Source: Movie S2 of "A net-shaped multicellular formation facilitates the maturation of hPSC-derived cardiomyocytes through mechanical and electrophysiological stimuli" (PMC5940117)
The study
The authors turn human pluripotent stem cells into cardiomyocytes with small molecules (CHIR99021, then IWP-2). The cultures take different multicellular shapes, including net-shaped and sheet-shaped, and the authors compare the properties of the two.

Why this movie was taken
It is part of the description of how each shape moves. This one should be sheet-shaped cardiomyocytes at day 15 of differentiation; the supplement's heading says net but its description says sheet, and the continuous cell layer in the frames fits sheet. The exact stem cell line is not stated for the movie. The film opens as unstained grey transmitted-light video (Olympus CX41) and ends with a colour map laid over the same kind of image. The map is lateral velocity from speckle tracking, on a bar from -64 to 64 pixel/s: by the paper's convention red is movement to the right, blue to the left, deeper colour faster; green is near zero. Axes are in pixels. No clock, frame interval or micrometre scale is given.

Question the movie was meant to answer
How does this culture move over time, and how are speed and direction distributed across the field?

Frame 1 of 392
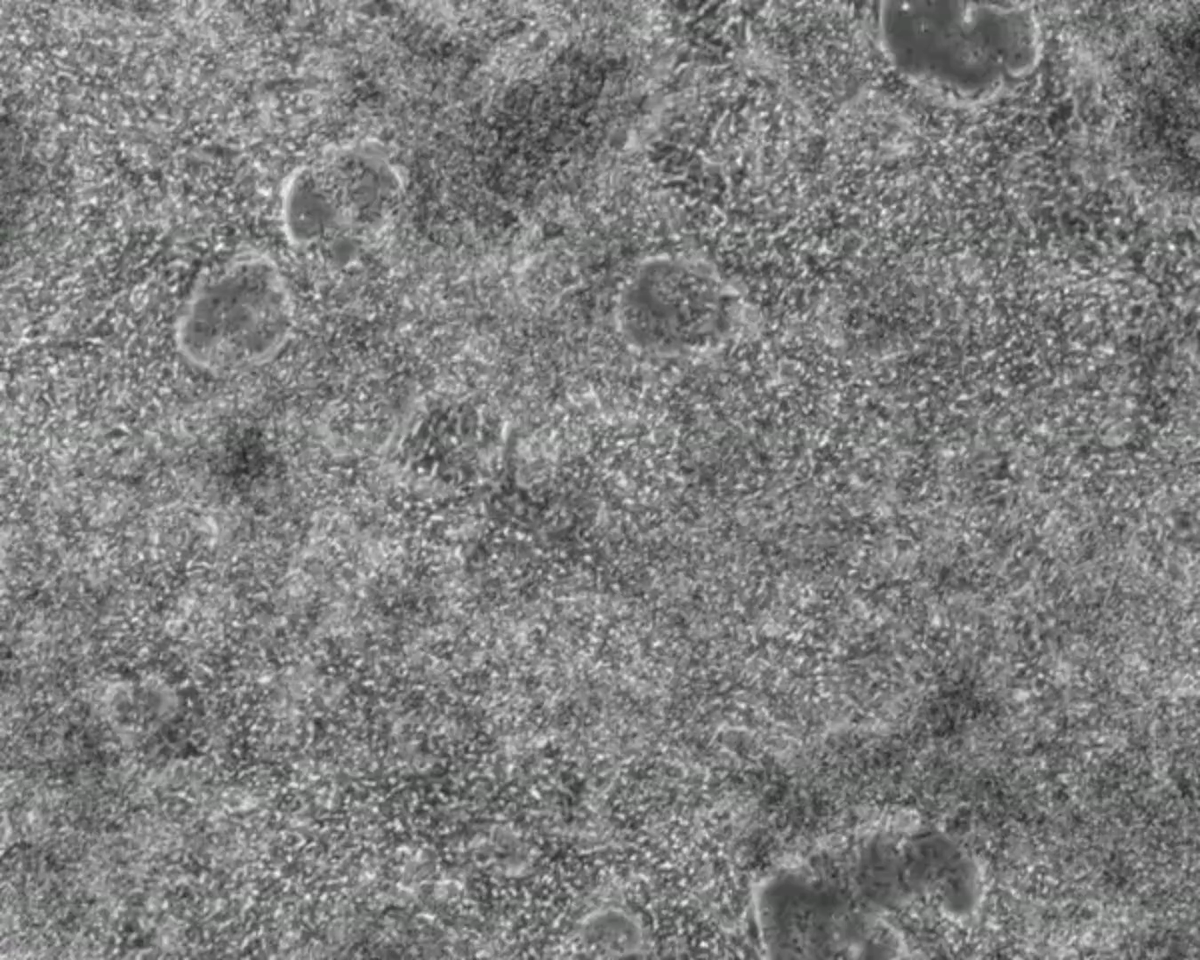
The cells here form a nearly unbroken, densely packed layer of cardiomyocytes, about two weeks after CHIR99021 switched on Wnt signalling to push pluripotent cells toward mesoderm and IWP-2 then blocked it to favour cardiac fate. In such cultures, known from other work, pacemaker-like cells depolarise spontaneously, gap junctions pass the excitation between neighbours, calcium entry and sarcoplasmic reticulum release drive actin-myosin shortening, and adherens junctions and desmosomes carry the pull from cell to cell. Calcium reuptake and elastic recoil then return the tissue to rest. A sheet should therefore move as a mechanically coupled body, and the film asks how far that holds: whether the whole field moves together, and where it moves fastest and in which direction.

The layer's fine granular texture, from unstained cell borders and contents, runs continuously between rounded, smoother patches with bright rims. These are probably gaps or thin places in the sheet, though fluid-filled blisters could look similar; either would locally change how force spreads. Individual cells can hardly be outlined, and nothing identifies non-cardiac cells that may be mixed in. One still cannot show whether the sheet is contracted or relaxed, so it serves as the positional reference for what follows.

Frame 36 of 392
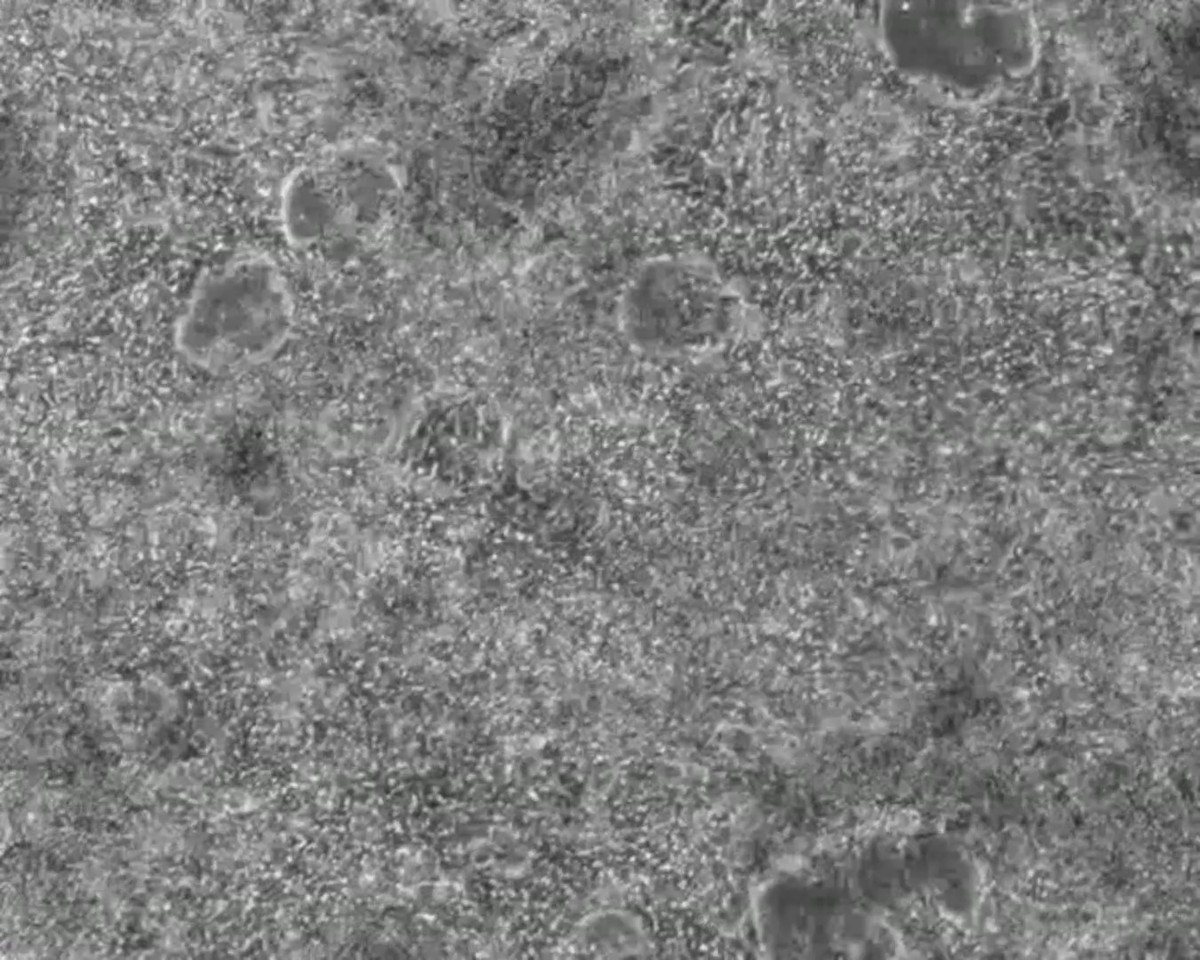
The sheet relaxes in this interval, after opening in what is probably a contracted state. Through frame 24 nothing in it moves; the picture is probably held still there rather than recording a sustained contraction. From frame 25 the cells slide to new positions and settle by about frame 33, with only a trace of drift after that.

The movement is opposed from place to place, so it cannot be a stage shift. Cells in the central band, from the upper border past the left side of the middle patch, and cells at the lower left move right, while those around the upper-left patches and across the right side move left. The largest shifts are only about 0.3 per cent of the field's width. A fast start that decays to a stop fits calcium reuptake releasing crossbridges while stretched neighbours recoil. The left and centre lead: by frame 27 they have lost about 40 per cent of their offset, the right side only about 10 per cent. The grain also softens while the tissue moves, which is partly compression and not a sign of contraction.

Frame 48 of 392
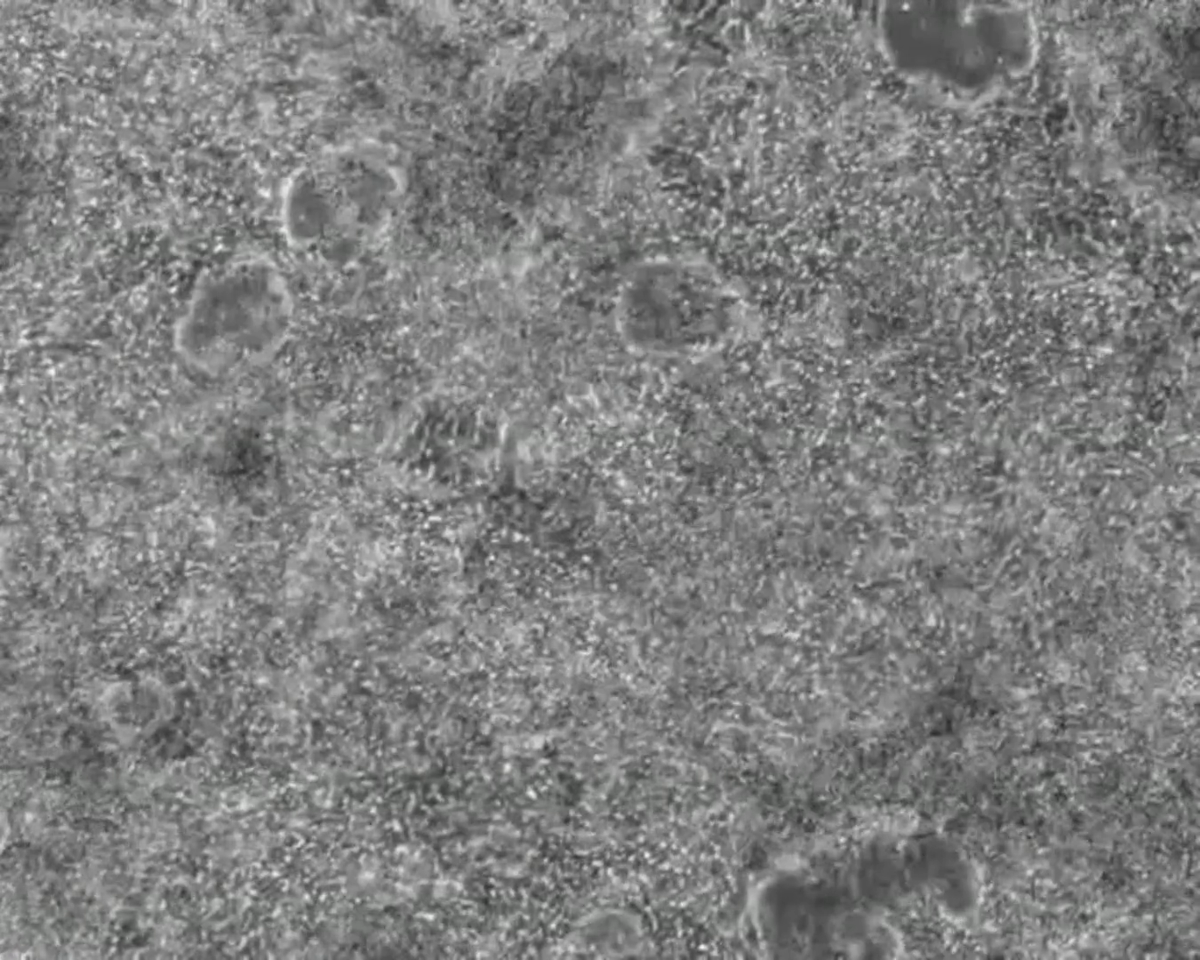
The sheet rests and then contracts. From frame 37 to 45 the cells hold the positions they recoiled to, as expected in diastole. At frame 46 cells on the left and lower-left flank jump left, by frame 47 the pull has reached the central band, and by frame 48 the right side is moving left as well. This ordered spread over two to three frames is what contraction following excitation through gap junctions would give, with the excitation entering this field from the lower left.

The patches show the strain between neighbours. By frame 48 the left rim of the middle patch has moved left while the two upper-left patches move right, so cells between them are shortening and drawing tissue in from both sides through their junctions. Lower-left cells have moved furthest, about 0.3 per cent of the field's width. These directions reverse those of frames 25 to 33, which supports reading that movement as relaxation.

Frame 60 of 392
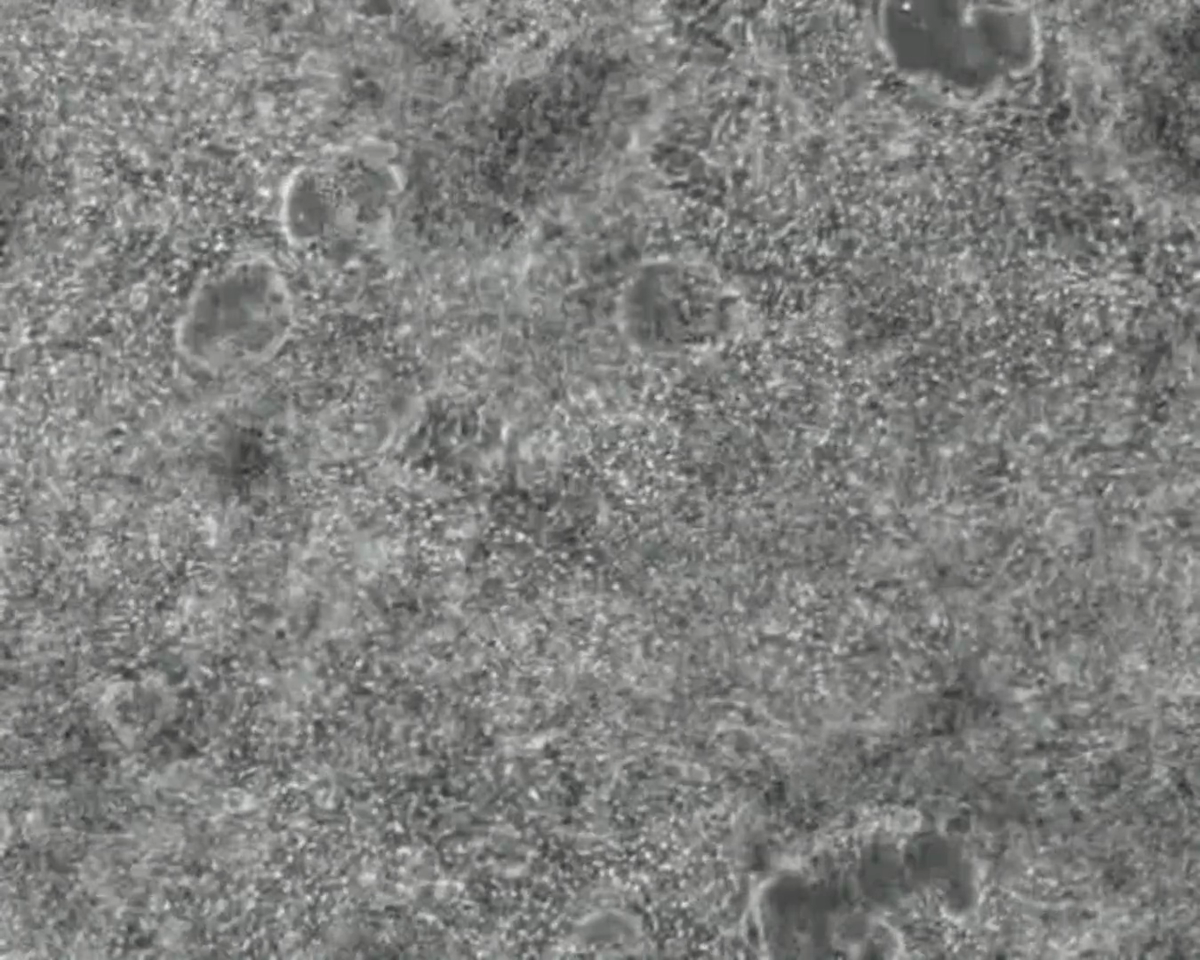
The contraction reaches its peak and gives way to relaxation. Between about frames 50 and 54 the lower-left cells and the central band are held furthest left, at about 0.4 per cent of the field's width, while the upper-left cells are drawn right, so the tissue between these regions is most shortened. From frame 54 they recoil, and by frame 60 the lower-left and central cells have recovered most of their shift.

The right side behaves differently. Its cells are first pulled left, toward the earlier-contracting tissue, until about frame 50; they then swing right, past their resting position, and stay there from about frame 56 to 59 while the left is already relaxing. Elastic recoil alone would bring them back to rest rather than hold them beyond it. Cells farther to the right, in or outside the field, are therefore probably shortening later and pulling them. The grain is soft throughout, mainly from compression of moving texture.

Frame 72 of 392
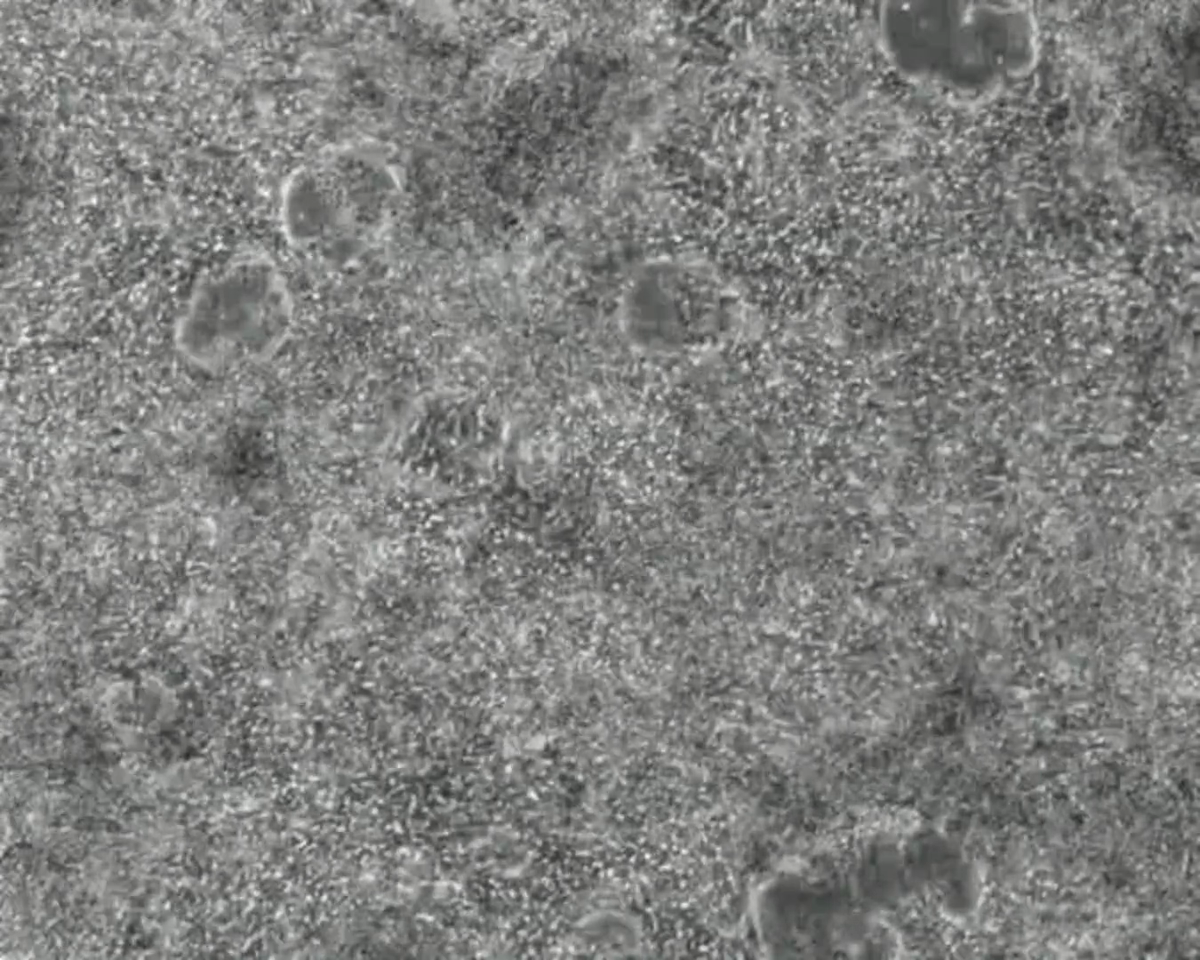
The sheet finishes relaxing and comes to rest. The right side is last to let go: at frame 61 its cells are still clearly to the right of their resting positions, and they settle by about frame 66, several frames after the left and centre. The tissue then holds still through frame 72, the diastolic interval in which cytosolic calcium should be low and few crossbridges pull.

The cells return to within about 0.1 per cent of the field's width of where they lay before the beat. The sheet therefore behaves elastically, with no lasting rearrangement from one contraction. A relaxation that passes in the same left-to-right order as the contraction suggests that regions activated first also switch off first, although delayed recoil of the right side would add to the lag. The changed grain inside the patches at frame 72 comes without displacement and is not a contraction.

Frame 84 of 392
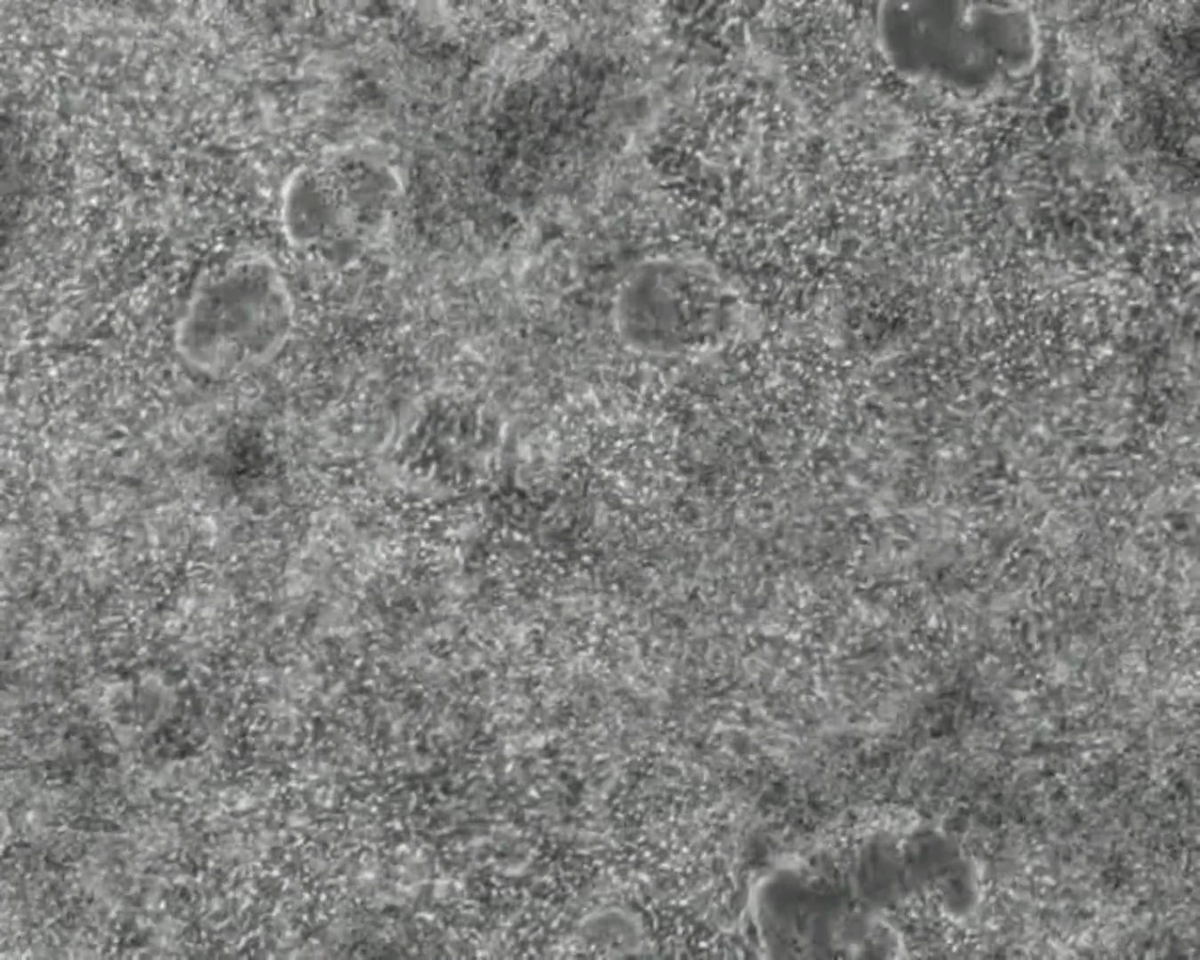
The sheet stays in diastole until about frame 76 and then begins a second beat. A faint leftward drift on the lower-left flank at frames 77 and 78 becomes a sharp pull at 79; the central band follows at about 80 and the right side at about 81. The order repeats the first beat, so excitation probably enters this field from the same side each time.

By frame 84 the contraction is near its peak. The left rim of the middle patch and the lower-left cells lie well to the left, the upper-left patches have been drawn right, and the right side is turning from its first leftward pull back toward the right. A stage shift would carry everything equally; these opposed shifts need cells shortening between the landmarks and pulling through their junctions. The onset comes 33 frames after the one at frame 46, which is the first sign of regular pacing.

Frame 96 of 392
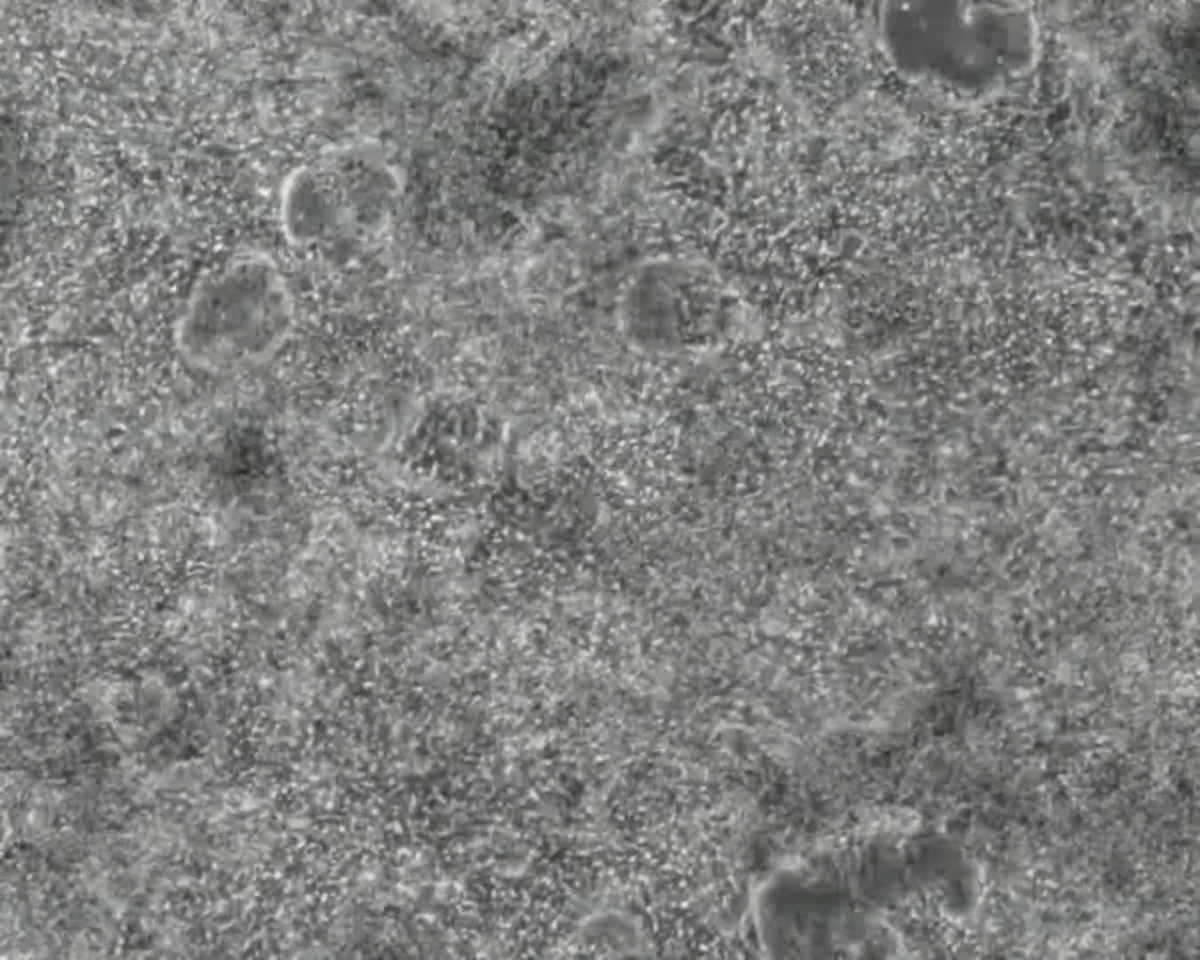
The second beat passes from peak to relaxation. The left and central cells are still held near full contraction at frame 85 and begin to recoil by about frame 87. The right side meanwhile swings rightward past its resting position, reaches its furthest point at about frames 89 to 91, and only then returns, as in the first beat. The two halves of the sheet are thus out of step: one relaxes while the other is still being pulled.

By frame 96 about three quarters of the displacement has gone, with the right side still trailing. The repeat of this late rightward excursion makes an accident of tracking unlikely and favours later-contracting tissue on the right over simple recoil, which should stop at the resting position. Falling calcium and elastic recoil then return the whole layer toward diastole.

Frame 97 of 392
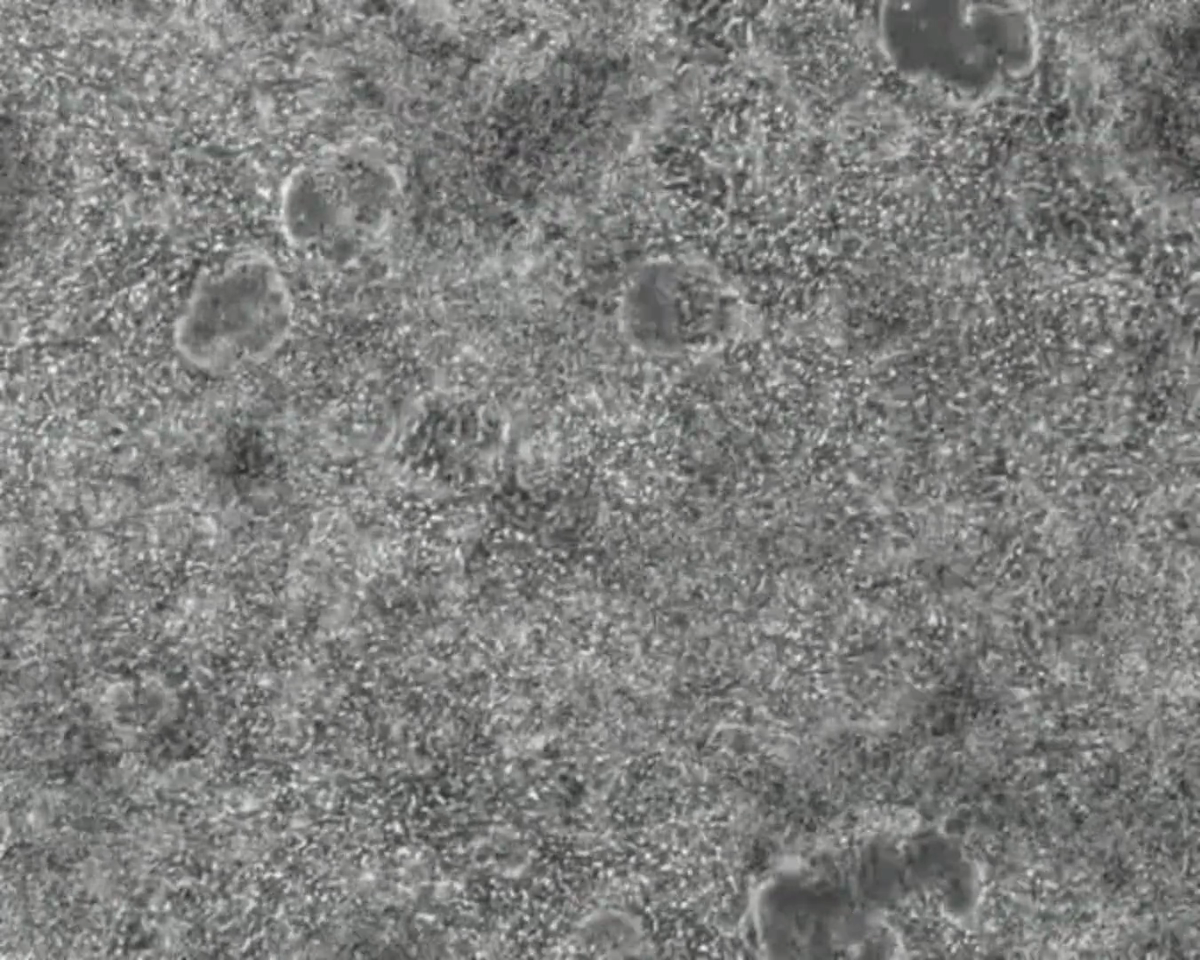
The sheet is back in diastole at the end of its second beat. In this single step the fine grain sharpens over the whole layer as the compressed image is refreshed, and the small leftover offset of frame 96 disappears with it. The cells now lie within about 0.1 per cent of the field's width of their positions before the beat. Part of the slow tail of relaxation at frames 93 to 96 was therefore probably stale picture detail lagging behind tissue that had already recoiled.

The return to the same resting positions after two contractions shows that the beat leaves no lasting shift, as expected when junctions and attachments to the dish hold and the tissue recoils elastically.

